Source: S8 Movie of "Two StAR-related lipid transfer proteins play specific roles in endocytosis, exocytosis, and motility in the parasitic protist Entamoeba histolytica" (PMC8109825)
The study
The authors silence or overexpress two START-domain lipid transfer proteins, EhLTP1 and EhLTP3, in trophozoites of this human parasite. They test lipid binding and transfer, growth, uptake and release of fluid, protease secretion, migration and ingestion of mammalian cells, and film the GFP-tagged proteins in living cells.

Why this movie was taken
It is part of the live imaging of fluid uptake (pinocytosis). Live trophozoites overexpress EhLTP1 tagged with GFP at its amino terminus (green). The medium contains RITC-dextran (red, 2 mg/ml), a fluid-phase marker, so red shows the outside fluid and any fluid taken up. Single merged panel, LSM780 microscope, 63x oil objective, 35°C, under a sealed coverslip. No clock or scale bar is visible in the two frames seen. The frame interval is not given for this movie; a related count of invaginations used 2.0 s intervals for 6.5 min.

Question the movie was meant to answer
Where is GFP-EhLTP1 in the cell while trophozoites are in dextran-containing medium, and does its distribution change during fluid uptake?

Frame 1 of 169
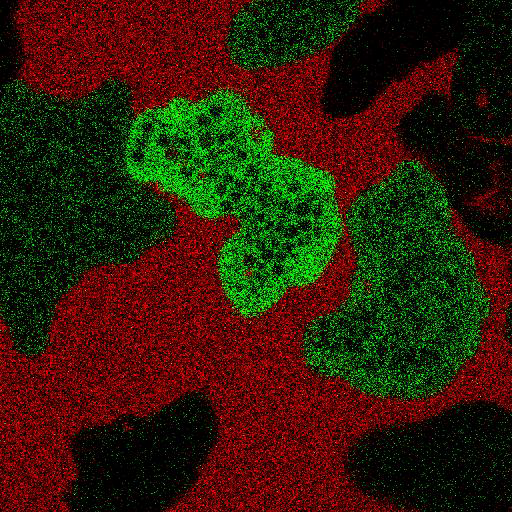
These *Entamoeba histolytica* trophozoites are crawling, wall-less cells that continuously drink the surrounding medium. In amoebae, actin-driven folding of the plasma membrane encloses droplets of fluid, which pinch off as pinosomes and pass into the endolysosomal system, while membrane returns to the surface. A START-domain protein such as EhLTP1 can carry single lipids between membranes, so it could help alter or resupply the membrane used in this traffic. The movie asks whether GFP-EhLTP1 gathers at the surface, at forming invaginations or on pinosomes.

At the start, GFP-EhLTP1 fills the cytoplasm, and no sharp plasma-membrane line or vacuole ring stands out. The brightest cell's rim looks stronger than its interior, but this may simply be organelle-poor ectoplasm; many round compartments that exclude GFP crowd the interior. Most of these also lack detectable dextran, so they are probably vacuoles that have not received labelled fluid. A few contain weak dextran signal, and a small dextran-containing pocket lies at this cell's edge; one frame cannot tell whether it is an open invagination or a sealed pinosome. GFP varies widely between neighbours, from strong to almost none, probably reflecting uneven expression, so recruitment must be judged within each cell.

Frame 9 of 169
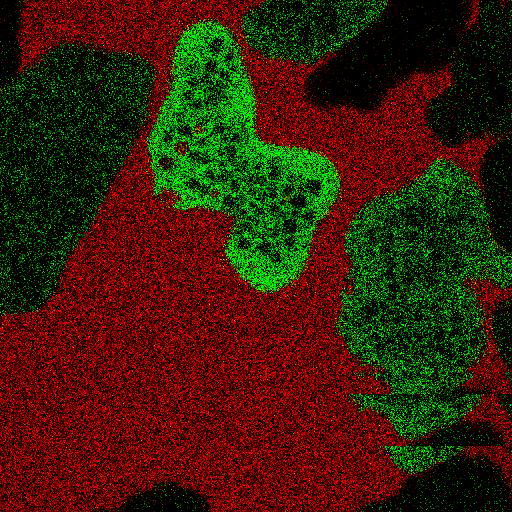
The brightest trophozoite advances by what looks like a bleb. A smooth, round bulge, at first without vacuoles, bursts from its upper edge, lengthens within a frame or two, then widens as vacuole-laden endoplasm flows in. Pressure-driven detachment of membrane from the cortex is a likely cause, since blebbing is an established way this amoeba explores and moves (reviewed in PMC10217974), but neither membrane nor actin is labelled here. GFP-EhLTP1 is bright in the bulge while it lacks organelles and becomes mottled once vacuoles enter, supporting the view that the bright rim is organelle-poor cytoplasm rather than membrane recruitment.

The bulge follows a failed front at the opposite lobe. There a GFP-filled, vacuole-poor corner pushes against the right neighbour and withdraws, and the margin beside it crumples into dextran-filled notches. These narrow to a thin pocket under the edge, then vanish as the end rounds, leaving no traceable pinosome.

A small cluster of dextran-containing compartments travels inside the upper lobe throughout, so these are probably sealed pinosomes; none gains a GFP ring. The original edge pocket also smooths away, while a new dextran-filled notch opens along the upper lobe's lower margin, again without GFP-EhLTP1 enrichment. The right neighbour's sheared outline is a scanning disturbance, not fragmentation.

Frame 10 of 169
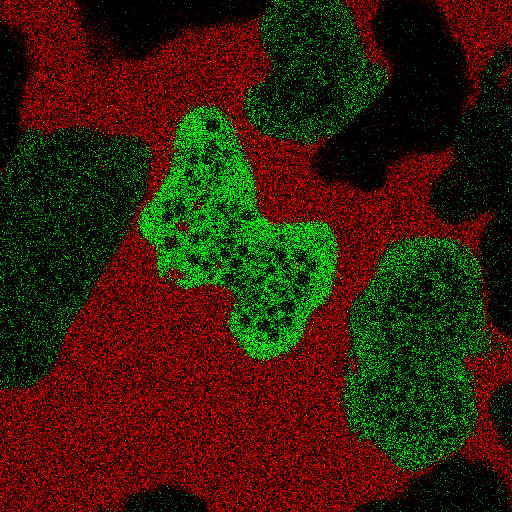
The trophozoites did not migrate together here. The whole field is displaced by the same amount, as when a stage is repositioned, and the right neighbour's shear in the last frame was probably that shift caught mid-scan, since the cell is now whole. Allowing for the shift, the brightest trophozoite's upper lobe has stopped advancing and drawn back slightly at its tip, with vacuoles close behind. A small organelle-poor bulge now pushes from its left flank, perhaps because pressure found a new weak point in the cortex. The right neighbour also rounds its pointed upper end and shortens a side projection.

The dextran-containing compartments keep their place among the vacuoles, supporting sealed pinosomes. The lower-edge notch persists and looks more closely bordered by cytoplasm, so it may be narrowing toward closure, but one optical plane cannot show sealing. GFP-EhLTP1 remains diffuse, with no clear enrichment around the notch or pinosomes.

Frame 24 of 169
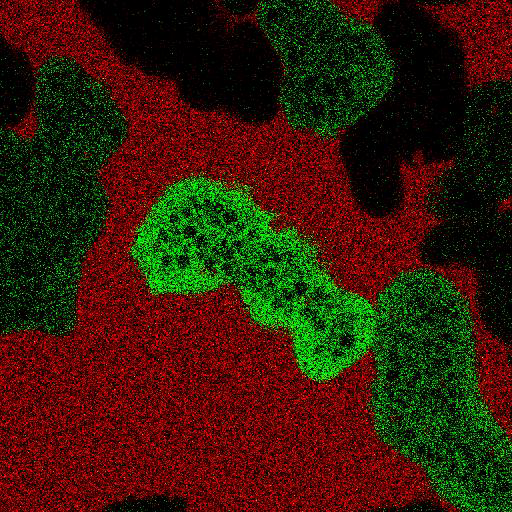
The brightest trophozoite is repolarising, swapping one leading end for another. Its upper lobe withdraws while the left-flank bulge briefly extends, then merges into a rounded end. Two new protrusions then push out from the opposite end; the upper one is reabsorbed, leaving a ragged margin, and the lower one advances until it abuts the right neighbour. Competing protrusions would fit local cortical weakening under shared cytoplasmic pressure, with the winner drawing in the endoplasm, though neither pressure nor cortex is measured. The right neighbour similarly bursts out and loses an upper bulge before stretching a lower projection.

The lower-edge notch looks enclosed for a moment, then is lost as the flank lobe merges and the margin smooths; no pinosome can be securely traced from it, so my suggestion that it was closing is weakened. Dextran-containing compartments enter the flank bulge, become scarce as it merges, and then appear inside both new protrusions. Cytoplasmic flow thus probably carries pinosomes into new fronts or into the optical plane; their later dimming does not show release. GFP-EhLTP1 stays cytoplasmic throughout, filling both new protrusions, without resolved enrichment at the notch or on any compartment.

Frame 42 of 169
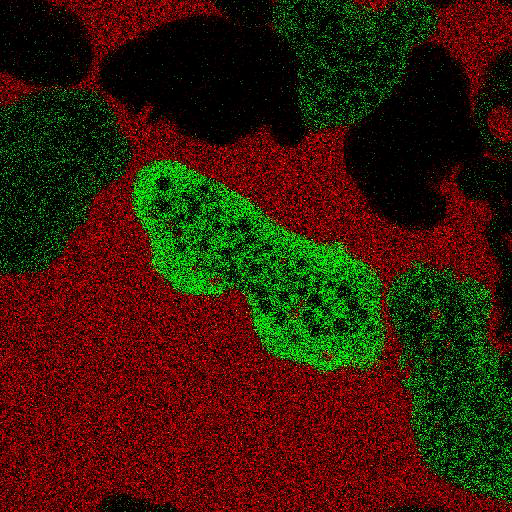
The brightest trophozoite presses on both ends at once. Its upper end erupts into a smooth, vacuole-poor, GFP-filled cap while the lower lobe lengthens; the cap then rounds off as the lower lobe broadens against the neighbour without passing it, and only later does the upper end extend again. Resistance from the neighbour may redirect pressure, but the earlier eruption shows that the upper end does not need it.

Dextran-containing compartments are few at first. One clear compartment appears in the lower lobe beside the margin, then fades; by the end several are scattered through both lobes, and some in the right neighbour. Either new pinosomes have formed or existing ones have entered the optical plane. The cell's margin also folds transiently, including a dextran-filled notch at the upper shoulder that smooths away with no traceable pinosome. The right neighbour pushes upward, then draws back, leaving a ragged upper edge as its opposite end lengthens.

The clearest candidate for bulk uptake is a dim cell at the right border, which wraps cytoplasm around a large medium-filled pocket until it looks round and enclosed. A connection outside this plane remains possible. GFP-EhLTP1 shows no distinct ring around this pocket or the smaller compartments and stays cytoplasmic.

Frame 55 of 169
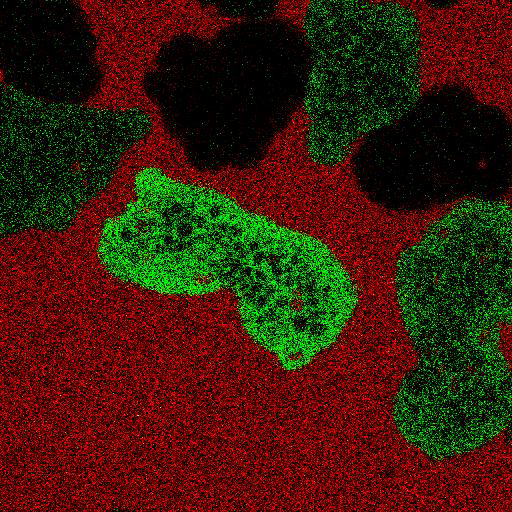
The nearly GFP-negative trophozoite above the brightest cell wraps medium into its margin as a front fails. One pocket forms at its left end while a rounded lower bulge is still out; as that bulge is lost, two more appear, each wrapped in thin cytoplasm. All three shrink or disappear over the next few frames as the margin smooths. They could be cups closing into pinosomes, folds reopening, or pockets leaving the plane. In the dark cell to its right, a ragged cleft gives way to one small round dextran spot, a better candidate for a sealed pinosome.

The brightest cell's lower bulge is reabsorbed while its upper lobe swings into a broad left-facing front, again filling with GFP before vacuoles enter. At its waist a dextran pocket opens under a small flap of cytoplasm; as the flap flattens into the margin, the pocket stays and comes to lie a little deeper, as an invagination sealing into a pinosome would. Another pocket forms in the narrowing lower tip, perhaps trapped by retracting folds. GFP-EhLTP1 borders them no more strongly than nearby cytoplasm, so recruitment is not resolved. The large pocket at the right border is no longer identifiable, leaving its sealing unconfirmed.

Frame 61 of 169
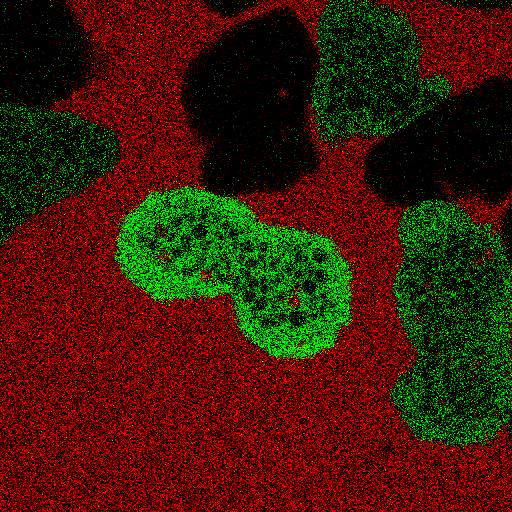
The brightest trophozoite gives a clear lesson in how hard uptake is to prove. Its ragged left front deepens into dextran-filled folds, and cytoplasm closes over one, leaving a pocket just beneath the margin. The pocket then dwindles in place and is gone as the front smooths into a rounded lobe. The two dextran-containing compartments farther inside were already there before it formed, so they are not its product. It may have reopened, left the plane or shrunk; lasting uptake is not shown.

The waist pocket is the stronger case. It rounds up and keeps its dextran while coming to lie deeper beneath a smooth margin, favouring a sealed pinosome. The lower-tip pocket shrinks to a faint spot as that end rounds.

GFP-EhLTP1 forms no distinct ring on either pocket, which argues against strong recruitment, although this noisy signal could hide a brief or weak one.

The nearly GFP-negative cell above pushes a blunt lobe down until it meets this cell, while its GFP-positive neighbour pulls back its lower tip and starts a small side bulge.

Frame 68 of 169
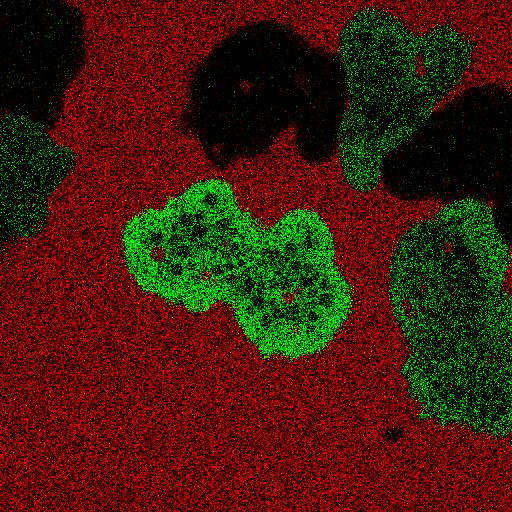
The brightest trophozoite now splits its effort between two fronts. Each lobe pushes a blunt bulge upward, on the side the nearly GFP-negative cell has just vacated, and the cleft between them deepens. GFP-EhLTP1 fills both bulges before many vacuoles enter, again like organelle-poor cytoplasm. The dextran compartments on the left, at the waist and in the right lobe hold their places while the margin reshapes, strengthening the case for sealed pinosomes.

The GFP-positive cell at upper right expands its side bulge into a broad arm. A dextran pocket appears at the arm's base, then enlarges and elongates, probably medium caught where arm and body fuse, though it may still open outside this plane. Its lower tip meanwhile extends.

The nearly GFP-negative cell withdraws its lower lobe, then extends a new one on its right. A dextran spot remains at the retracting tip, as if trapped in collapsing membrane. GFP-EhLTP1 shows no resolved ring around the arm pocket or the compartments.

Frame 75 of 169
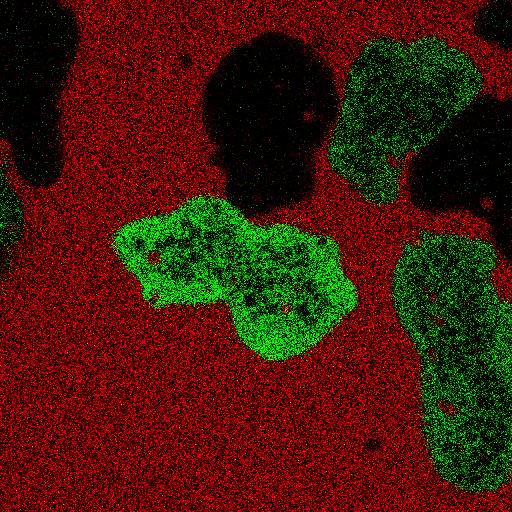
The right neighbour gives the clearest closure so far. Medium fills a notch in its lower flank; a narrow, GFP-filled lobe bursts out beside the notch and broadens, and cytoplasm closes the mouth within a frame or two. The dextran pocket then persists, moving away from the margin, as expected of an invagination sealed into a pinosome, though a link outside this plane cannot be excluded. GFP-EhLTP1 forms no narrow ring during or after this closure, although this cell's signal is dim.

In the nearly GFP-negative cell, the right lobe merges into the body with a dextran pocket inside, then retracts. A fresh lobe bursts from a narrow neck, widens and reaches the brightest cell. A dextran spot later sits in the main body, possibly the same pocket drawn inward.

The upper-right cell absorbs its arm and the base pocket disappears, so my suggestion of trapped medium remains unproven. The brightest cell flattens its right upper bulge and erupts a vacuole-poor bulge from its left lobe, which then narrows. A notch at its lower end becomes a small pocket that soon fades. Its left and right-lobe compartments persist, while the waist one dims until only a weak spot remains. GFP-EhLTP1 stays cytoplasmic, without resolved rings.

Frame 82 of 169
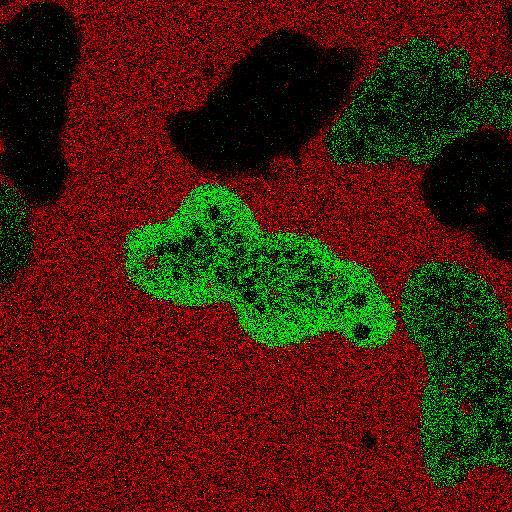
The brightest trophozoite settles a contest between protrusions on its right flank. An upper corner bulges briefly and flattens, while a lower front bursts toward the right neighbour. GFP-EhLTP1 fills this front before large dextran-free vacuoles stream in, showing endoplasm following organelle-poor cytoplasm. These vacuoles probably belong to compartments that recent fluid has not reached. As the nearly GFP-negative cell pulls away, the bright cell's upper bulge also extends and receives a vacuole.

The ragged left end rounds without losing its dextran compartment, further supporting a sealed pinosome. The small dextran spot near the waist becomes easier to see, so its earlier dimming may have been a change of focal plane. The right-lobe compartment grows fainter. In the right neighbour the pocket closed earlier rounds up and stays deep in the cytoplasm, strengthening the case that it is a pinosome.

The nearly GFP-negative cell replaces its lower lobe with a left-facing one, and its abandoned margin crumples into a medium-filled, still-open fold. The upper-right cell absorbs its lower tip and sends an arm rightward, while the right neighbour withdraws its upper end. GFP-EhLTP1 forms no resolved ring on vacuoles or dextran compartments.

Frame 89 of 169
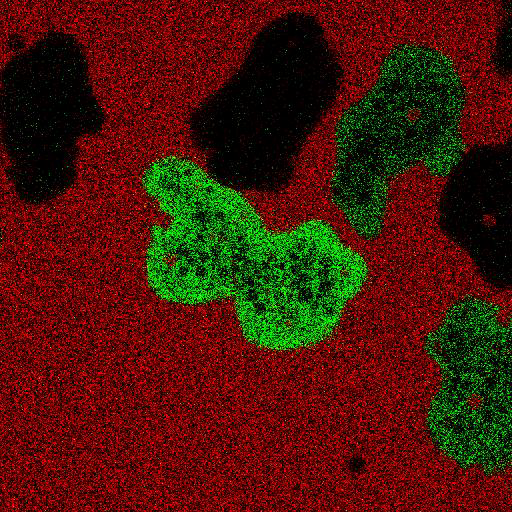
The brightest trophozoite abandons its lower-right front and commits to its upper lobe. A narrow, GFP-filled bulge erupts there, broadens almost at once and lengthens along the nearly GFP-negative neighbour, with mottled endoplasm following. Meanwhile the right front draws back and its large dextran-free vacuoles can no longer be picked out, as if cytoplasm were being redirected between competing outlets.

This cell's left dextran compartment survives the reshaping, as expected of a sealed pinosome. A small dextran pocket also becomes visible beneath the retracted right margin, possibly captured as surplus membrane folded, but its closure is not seen. The new medium-filled cleft behind the upper lobe remains open.

In the nearly GFP-negative cell, a blunt lobe bursts from the crumpled margin and erases its open fold without a traceable pinosome: folding need not end in uptake. The upper-right cell swaps its right arm for a lower lobe, and a dextran compartment comes into view in its body. GFP-EhLTP1 forms no resolved ring around any of these compartments or the cleft.

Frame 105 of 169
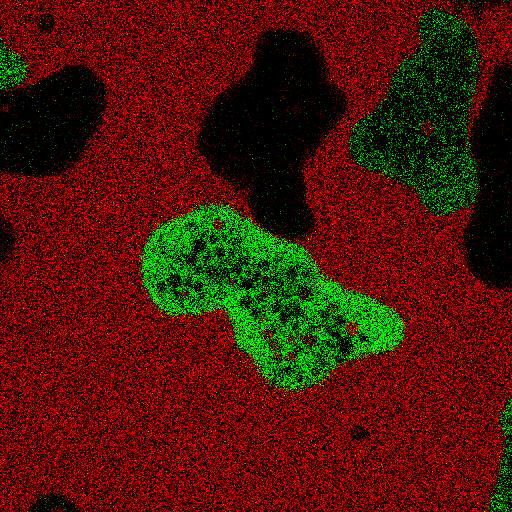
The brightest trophozoite appears to accumulate fluid in the lobe where its margin repeatedly folds. After dropping its upper lobe, it pushes left and downward. The lower margin turns ragged, smooths as that end lengthens, then roughens again before a narrow tip forms. Dextran compartments inside this lobe increase from one or two to several, so some folds were probably sealed into pinosomes, though compartments could also have entered the focal plane. Finally, a blunt front bursts rightward, filled with GFP-EhLTP1 and few vacuoles, while the lower tip rounds; one dextran compartment sits at its base. No compartment acquires a resolved GFP ring, even where several cluster.

In the nearly GFP-negative cell, a lower lobe encloses one pocket, then about three, but turns ragged and loses them before a new lobe forms, so lasting uptake is unproven. The upper-right cell's lower lobe narrows at its neck, appears detached, then vanishes; an out-of-plane bridge is likelier than demonstrated fragmentation. Its dextran compartment persists, supporting a sealed pinosome.

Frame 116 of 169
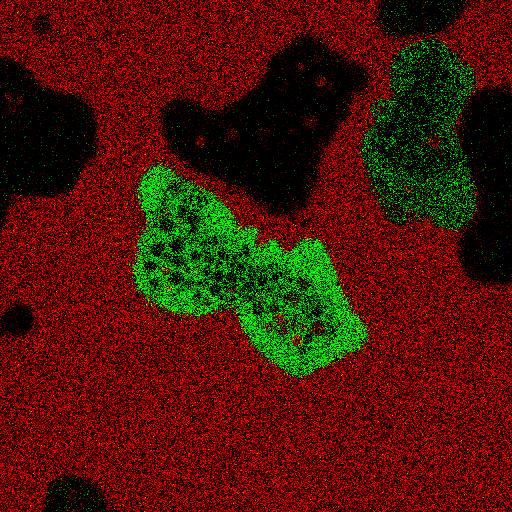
The nearly GFP-negative trophozoite now holds more labelled fluid in view. Its lower lobe swings right and stalls while its left flank turns ragged; several dextran compartments then appear in its upper body, and a blunt lobe bursts leftward, smoothing that flank. One compartment appears near the new lobe's base and persists, probably a pinosome made from those folds, though its closure is not seen. The upper ones lie far from the folds, so they may have risen into focus. With so little GFP, this cell says little about EhLTP1 recruitment.

The brightest cell drops its right front, narrows and stretches its left end, then erupts upward beside this neighbour; GFP-EhLTP1 fills the bulge before vacuoles enter. Behind it the margin crumples into open, dextran-filled folds, probably surplus membrane, beside a second blunt bulge. The right-lobe compartments persist, as sealed pinosomes would, and neither they nor the folds gain a resolved GFP ring. The upper-right cell's new lower lobe stays joined by a neck that then widens, showing how a missed neck could mimic detachment.

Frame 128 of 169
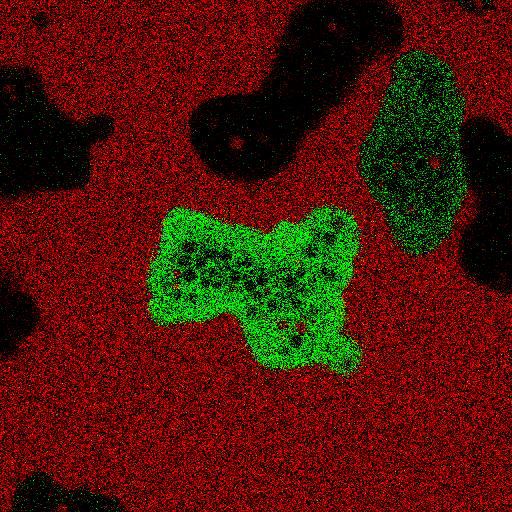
The brightest trophozoite again shifts between outlets. Its left front stalls and roughens, then a round lobe bursts from the upper-right bulge, lengthens and fills with vacuoles, then shortens and broadens as a smaller bulge emerges below. The open folds noted earlier smooth away without a traceable pinosome, so that surplus membrane was probably drawn flat again. New folds appear at the lobe's base, then also largely fill in. Dextran compartments persist on the left and in the lower-right lobe, still without resolved GFP-EhLTP1 rings.

In the nearly GFP-negative cell, two dextran compartments in the left-hand lobe draw somewhat closer but are still separate when the outer one dims and vanishes. The inner one keeps its place and brightens, then persists. The dextran in the single compartment roughly matches the earlier total of the two, so fusion is possible, but contact is never seen and both changes could come from shifts of focus. This cell's lower tip briefly bursts sideways and collapses as cytoplasm commits to its upper end. The upper-right cell absorbs a short side bulge and loses its neck; its main dextran compartment persists.

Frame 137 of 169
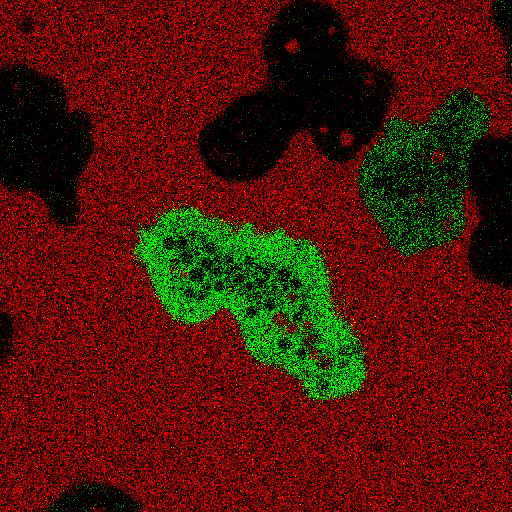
The upper-right trophozoite gives the clearest look at a large fluid pocket in a cell with visible EhLTP1. As its lower tip extends, dextran appears inside its upper end and enlarges until only a thin cytoplasmic arch surrounds it. The arch then becomes ragged, the pocket is lost and a blunt arm grows beside the site. This looks more like a cup or fold reopening than lasting uptake, although closure above or below the plane remains possible. GFP-EhLTP1 is in the arch, but no more strongly than in the body, so enrichment is not resolved.

The brightest trophozoite extends its upper-left corner, absorbs its upper-right bulge, then bursts lower right. GFP again fills the front before vacuoles follow, and the margin behind wrinkles. More dextran compartments are visible in this lobe, without resolved GFP rings; they may be new or carried into focus.

In the nearly GFP-negative cell, the compartment suggested to come from fusion fades while others appear in distant lobes, so that inference stays tentative.

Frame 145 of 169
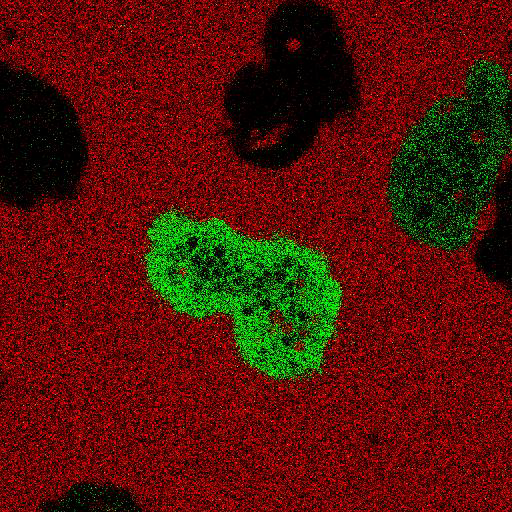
The nearly GFP-negative trophozoite appears to fold a sheet of medium into its left-hand lobe. A faint dextran arc forms inside the lobe, brightens into a crescent following the outer margin, then shifts inward as a band with small round dextran spots beside it. New cytoplasm probably spread over an older surface and trapped a thin cleft, which could feed pinosomes. However, the left margin is indented near the band, so the cleft may still be open, and no spot is seen pinching off. With so little GFP, this cell cannot show whether EhLTP1 is recruited. Its right lobe retracts and the compartments there leave view; the upper one persists.

The brightest cell rapidly withdraws its lower-right tip into a rounded lobe, while a small GFP-filled bulge erupts at its upper left and broadens. Dextran compartments remain in both lobes despite this reversal, as sealed pinosomes would, without resolved GFP-EhLTP1 rings. The upper-right cell absorbs its arm, then pushes out another; its main compartment also persists.

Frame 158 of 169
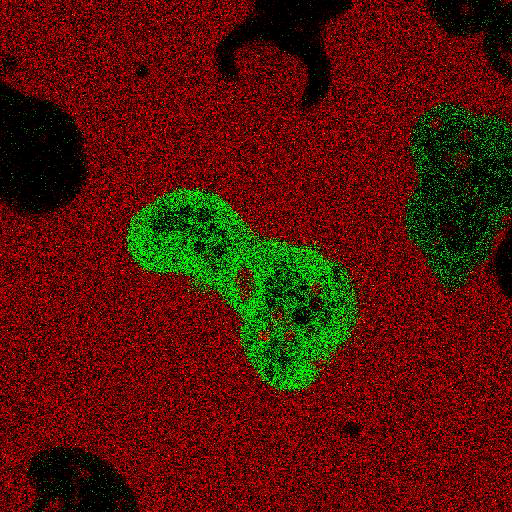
The nearly GFP-negative trophozoite shows that its crescent was an open fold, not captured fluid. A curved arm lengthens around the band, and the cleft opens to the medium at the arm's tip. The arm then seems to rejoin the body, leaving two pockets in view; one soon disappears as a lower lobe bursts out, and finally two arms border a wide, medium-filled bay. An apparently enclosed pocket can therefore be a transient surface fold, though some fluid could have been sealed elsewhere.

The brightest cell pushes out a right lobe, bends it and absorbs it, while its left end lengthens behind a vacuole-poor, GFP-filled cap, then broadens. At the waist between these competing ends, a pocket comes into view, becomes hard to follow, then is clear as a large dextran-filled oval, probably a pinosome or deep fold. Several smaller compartments persist in the right lobe. GFP-EhLTP1 around the oval is brighter than in the vacuole-crowded endoplasm, but as a broad zone about as bright as the vacuole-poor cap rather than a narrow ring. Organelle-poor cytoplasm at the narrow waist is enough to explain it, so recruitment remains unresolved.

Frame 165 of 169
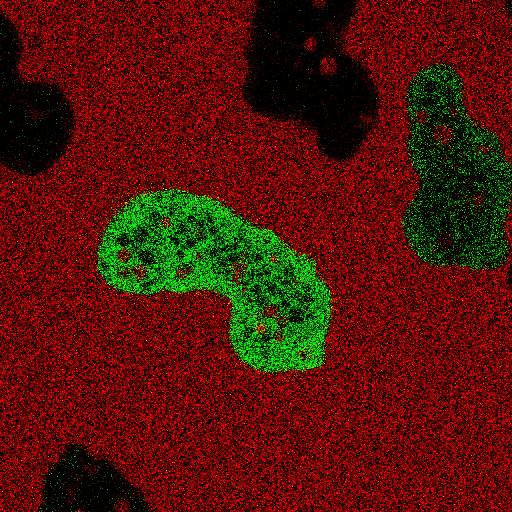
The brightest trophozoite settles its tug-of-war in favour of the left end. That end pushes forward behind a vacuole-poor cap filled with GFP-EhLTP1, then broadens as endoplasm streams in and the waist thickens. Several dextran compartments appear in the new front along with this endoplasm, so they were probably carried there or into focus rather than all formed on site. The waist oval shrinks and becomes fainter deep in the cytoplasm without visibly opening, which favours a pinosome over a deep fold, though it may be leaving the plane. At the shrinking rear, a dextran pocket forms near the corner, then dwindles as the margin puckers. None gains a resolved GFP ring.

In the nearly GFP-negative cell, cytoplasm fills the bay between the arms, and new lobes burst downward. Two rounded dextran pockets then persist, possibly fluid left by the folding, but the larger lies near the margin and its sealing is unseen. The upper-right cell absorbs its lower tip and extends its upper end.

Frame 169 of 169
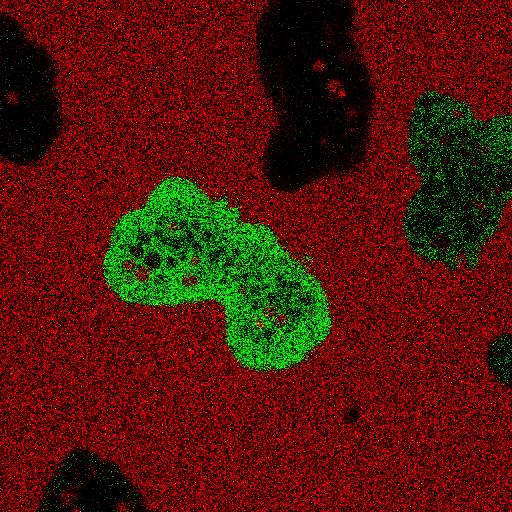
The brightest trophozoite opens yet another outlet: after its left end stalls, a blunt bulge erupts from that lobe's upper margin. GFP-EhLTP1 fills it while it is nearly vacuole-free. Behind it the flank puckers into small knobs, probably surplus membrane, but none is seen sealing fluid inside. The dextran compartments in both lobes persist. The waist oval is lost without visibly opening, so its fate stays unknown, and the rear corner pocket vanishes as that end rounds.

The nearly GFP-negative cell pours cytoplasm into its lower end, and its two dextran pockets travel down together, the larger now farther from the margin; this favours sealed pinosomes. The upper-right cell bursts out a right arm while its lower edge frays, and its main compartment drops from view.

To the end, GFP-EhLTP1 remains a diffuse cytoplasmic protein, with no resolved enrichment at folds or pinosomes. Brief or weak contact with those membranes, enough for lipid transfer, could escape this noisy, overexpressed signal.

